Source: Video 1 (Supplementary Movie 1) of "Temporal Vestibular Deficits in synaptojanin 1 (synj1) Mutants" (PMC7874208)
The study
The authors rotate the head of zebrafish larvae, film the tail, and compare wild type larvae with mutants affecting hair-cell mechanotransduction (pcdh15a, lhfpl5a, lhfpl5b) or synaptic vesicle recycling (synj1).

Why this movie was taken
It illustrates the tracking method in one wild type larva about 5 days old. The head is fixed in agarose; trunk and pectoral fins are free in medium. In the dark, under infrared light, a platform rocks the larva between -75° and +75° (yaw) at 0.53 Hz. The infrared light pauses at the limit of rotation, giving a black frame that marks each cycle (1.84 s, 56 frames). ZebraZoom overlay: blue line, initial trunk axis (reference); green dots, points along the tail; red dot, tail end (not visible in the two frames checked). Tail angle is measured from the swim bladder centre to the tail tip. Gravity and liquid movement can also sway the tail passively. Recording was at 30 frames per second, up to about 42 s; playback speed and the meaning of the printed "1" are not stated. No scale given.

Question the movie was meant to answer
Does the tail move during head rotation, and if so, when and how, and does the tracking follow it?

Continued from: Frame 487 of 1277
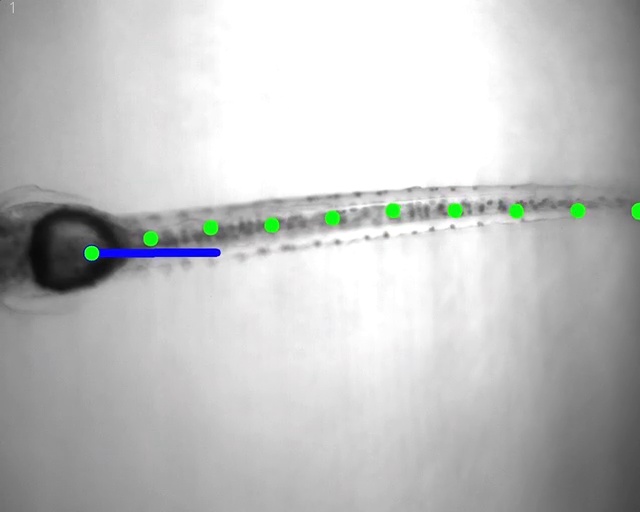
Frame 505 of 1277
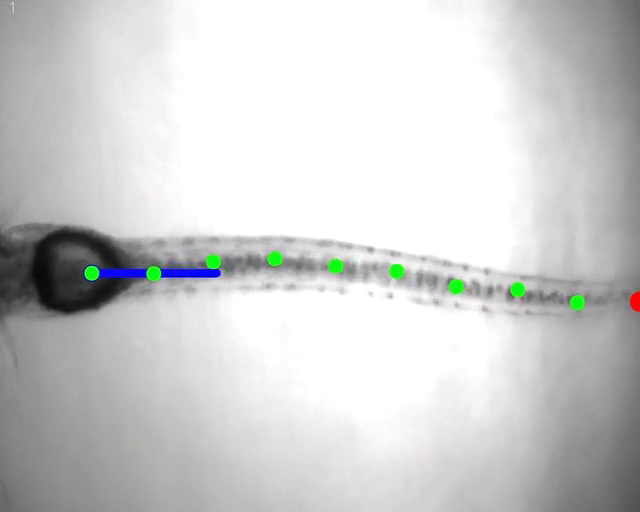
The larva releases its post-limit bend, then reverses too quickly for rocking alone. For 0.2 s the rostral trunk stays bent while the caudal counter-curve flattens, raising the tip angle from about 4° to 6°; the small initial angle thus partly reflected that counter-curve. The trunk then straightens rostrally first, probably as concave-side drive fades, and its middle crosses slightly to the new side while the caudal tail steepens toward the old one. Within the next 0.1 s both curvatures flip, leaving a shallow S with the tip about 3° to the new side. That flip probably reflects a swim stroke travelling tailward, though later beats are not yet seen.

It comes about 0.7 s after the marked limit, the phase at which fast reversals have been under way in nearly every cycle so far, so gating of swimming by the rotation is likely, though vestibular and passive triggers cannot be separated here.

Only the pectoral fin on the new side opens, as the trunk straightens, suggesting shared steering drive or flow. Tracking catches the reversal, but its tip angle stays near 5° through the rostral crossing.

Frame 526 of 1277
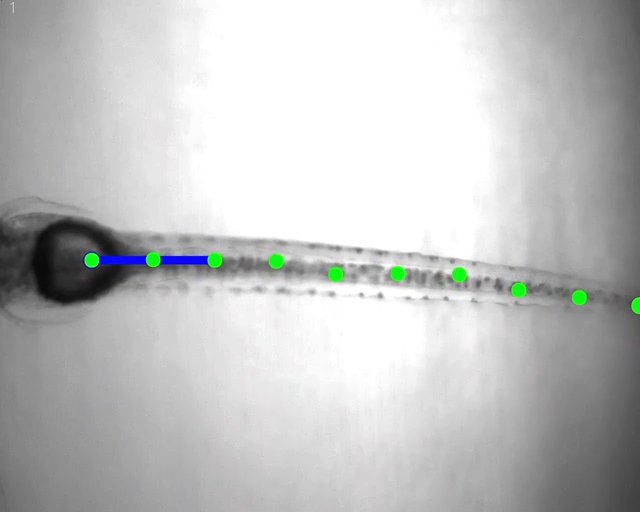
The larva continues the swim stroke suspected at frame 505 as a burst across the expected opposite limit. Within about 0.1 s the caudal half swings over to the old side, then the mid-trunk bows about 9° to the new one as the tail tip trails near midline, and the whole tail follows to about 11°. Spinal circuits probably drive this travelling wave, although the sampled frames cannot count its beats. The pectoral fins open on alternate sides during the burst, then fold afterward, which fits the fin-trunk coupling described for larval slow swimming [PMC3281131].

By 0.3 s after the limit the larva is almost straight but angled 6° toward the side it usually takes in this phase, and it eases to 5° as the rostral trunk straightens first. Unlike frame 301, the burst thus leaves a postural bend, probably residual vestibular drive, though gravity or elastic recoil could contribute. Swimming at this phase has now recurred in every cycle, which makes gating by the rotation likely.

Tracking follows each reversal, but the tip angle falls near zero while the mid-trunk is strongly bent.

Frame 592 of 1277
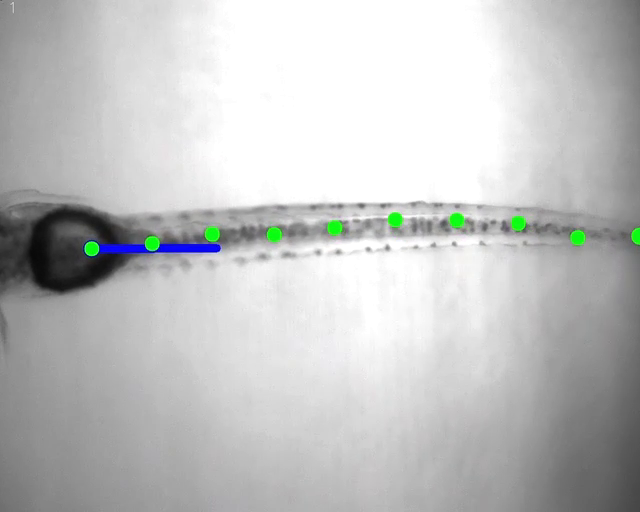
The larva repeats its sequence of slow bend, swim burst and opposite bend. Around the first marked limit the rostral trunk crosses first while the mid-tail stays behind and the caudal tail curves toward the new side, and within another 0.1 s the whole body lies on the new side at 6-7° or more, perhaps with one stroke. This bend peaks at about 8-9° and relaxes rostrally first.

From about 0.7 s after that limit the body reverses quickly for some 0.4 s: the mid-trunk bows to the old side with the caudal tail straight or curved back, the rostral trunk then turns over, and just after the opposite limit the mid-trunk swings 10° to the new side before the tail follows. The pectoral fins open on alternate sides. This is another swim burst, so swimming has accompanied this sweep in every cycle.

The larva then holds about 6-7° on the new side, close to the bend a cycle earlier. That bend therefore probably belongs to the rocking-linked posture, but its regularity fits gravity sway as well as vestibular drive. It reverses smoothly, rostral trunk first; now the mid-tail has crossed to about 4-5° and only the caudal tail trails.

Tracking follows the body, but its tip angle of about 1° hides the current reversal.

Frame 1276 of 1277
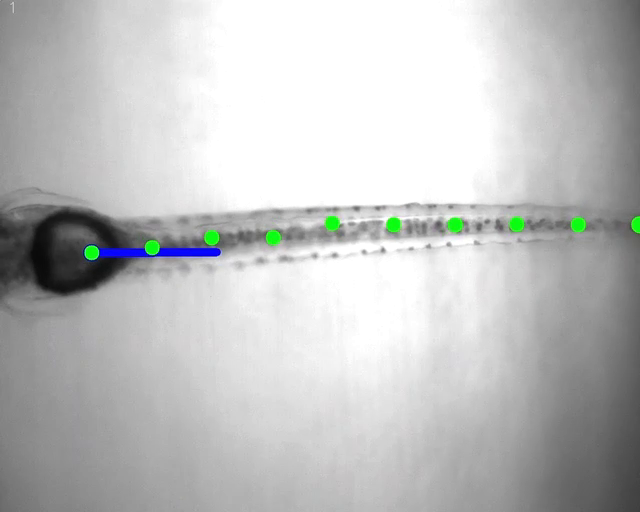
The larva keeps alternating its trunk bend in every one of the last twelve rocking cycles, about 23 s. Fast, tailward-travelling reversals still occur in most of these cycles, again about 0.7-1.2 s after the marked limit, but they weaken toward one or two strokes, and in two cycles only a gradual crossing is seen. Meanwhile the bend after marked limits shrinks from about 8° mid-trunk to 3-6°, while the bend after opposite limits stays near 6-8° and the swim bladder region sways as far as before. A purely passive sway driven by the same rocking should not shrink on one side only, so muscle drive has probably declined or its balance shifted; adaptation, fatigue and a drifting resting posture cannot be told apart.

At the end the rostral trunk begins nearly straight while the caudal tail lies about 5° to one side. Within 0.23 s the trunk arches to the opposite side, across a marked limit, and the tail follows, ending about 3° to the new side. Persistence argues against a response confined to the onset of rocking and fits continuing vestibular drive to axial muscle.

Both pectoral fins spread during the final swing, then fold, perhaps through shared motor drive or flow. Tracking follows the reversal despite sideways steps. The tail clearly moves, but this movie alone cannot separate reflex from lagged sway; mechanotransduction mutants under identical rocking would test that.

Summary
Head rotation should open mechanotransduction channels in utricular hair cells. Afferents, brainstem vestibular and reticulospinal or vestibulospinal neurons, and spinal motor neurons then bend the trunk. The larva is nearly straight for the first 0.6 s, before rocking starts at about frames 19-22; the fin fold by frame 4 precedes it. The trunk begins to bend within about 0.2 s of onset, crosses the first marked limit near 1.1 s and holds about 9° at frame 43. It then alternates sides in every cycle to 42.5 s. The swim bladder region reaches its extreme at the limit, the rostral trunk about 0.15 s later and the caudal tail about 0.35 s later. Faster, tailward-travelling reversals, probably swim bursts, break into this rhythm in nearly every cycle, about 0.7-1.2 s after the marked limit, as the head swings toward the opposite limit (for example frames 55, 166-175, 223-232, 280-295, 331-346, 388-403, 445-457, 502-514, 559-571). A longer burst runs from 2.8 to 3.7 s. Late in the movie the bursts weaken, and the bend after marked limits falls from about 8-10° to 3-6°, while the opposite bend, after 10-12° in the first two cycles, stays near 6-8°.

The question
Partly answered. The tail moves, and its slow bends follow rotation throughout: toward one side after marked limits (frames 43, 154, 205, 547) and toward the other after opposite limits (frames 73, 133, 183, 526). The rostral trunk leads and the caudal tail trails. The swim reversals are far faster than the rocking-rate bends, so they are muscular; they account for much of the cycle-to-cycle variation in tail angle. The slow bend could be a reflex or lagged gravity and fluid sway. In other head-embedded larvae the tilt reflex bends the tail toward the upper ear [PMC10006170], but which ear is up is not shown here, so the direction cannot decide it and this movie cannot prove a reflex.

Tracking follows most bends and beats, with rostral steps (frames 1, 1276), a missed strong curl (frame 106) and invalid arcs on dark frames. The caudal tip often leaves the field, and counter-curves make the tip angle understate the bend.

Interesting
1. Fast reversals occur late in the sweep away from the marked limit in 20 of 22 cycles, and much less often in the return sweep. One direction of tilt, or its velocity, may gate swimming, and the weaker late bursts may reflect habituation or fatigue. Confidence is high for the timing in this larva, low for the cause, since the mount or resting posture could be asymmetric and one frame in three was measured. High-speed filming of many larvae, with the larva turned end for end, would test it.

2. The swim bladder region sways smoothly and about equally in every cycle, while the tail bend after marked limits shrinks with time. A passive sway, perhaps buoyancy acting on the gas-filled swim bladder, may underlie a variable muscle response. Confidence is moderate for the difference, low for the cause. Anaesthetised larvae, larvae with a deflated swim bladder, and a fixed landmark on the mount would separate them.

3. In most burst frames where fins were checked, a pectoral fin spreads on the side opposite the caudal tail's curve (frames 169, 283, 289, 343), as in larval slow swimming [PMC3281131], but fins open together or on either side during slow bends. Swimming may couple fins to trunk more tightly than posture does. Confidence is moderate for the bursts, low for the slow bends, because flow moves fins. Fin motor-nerve recordings during rocking would test it.

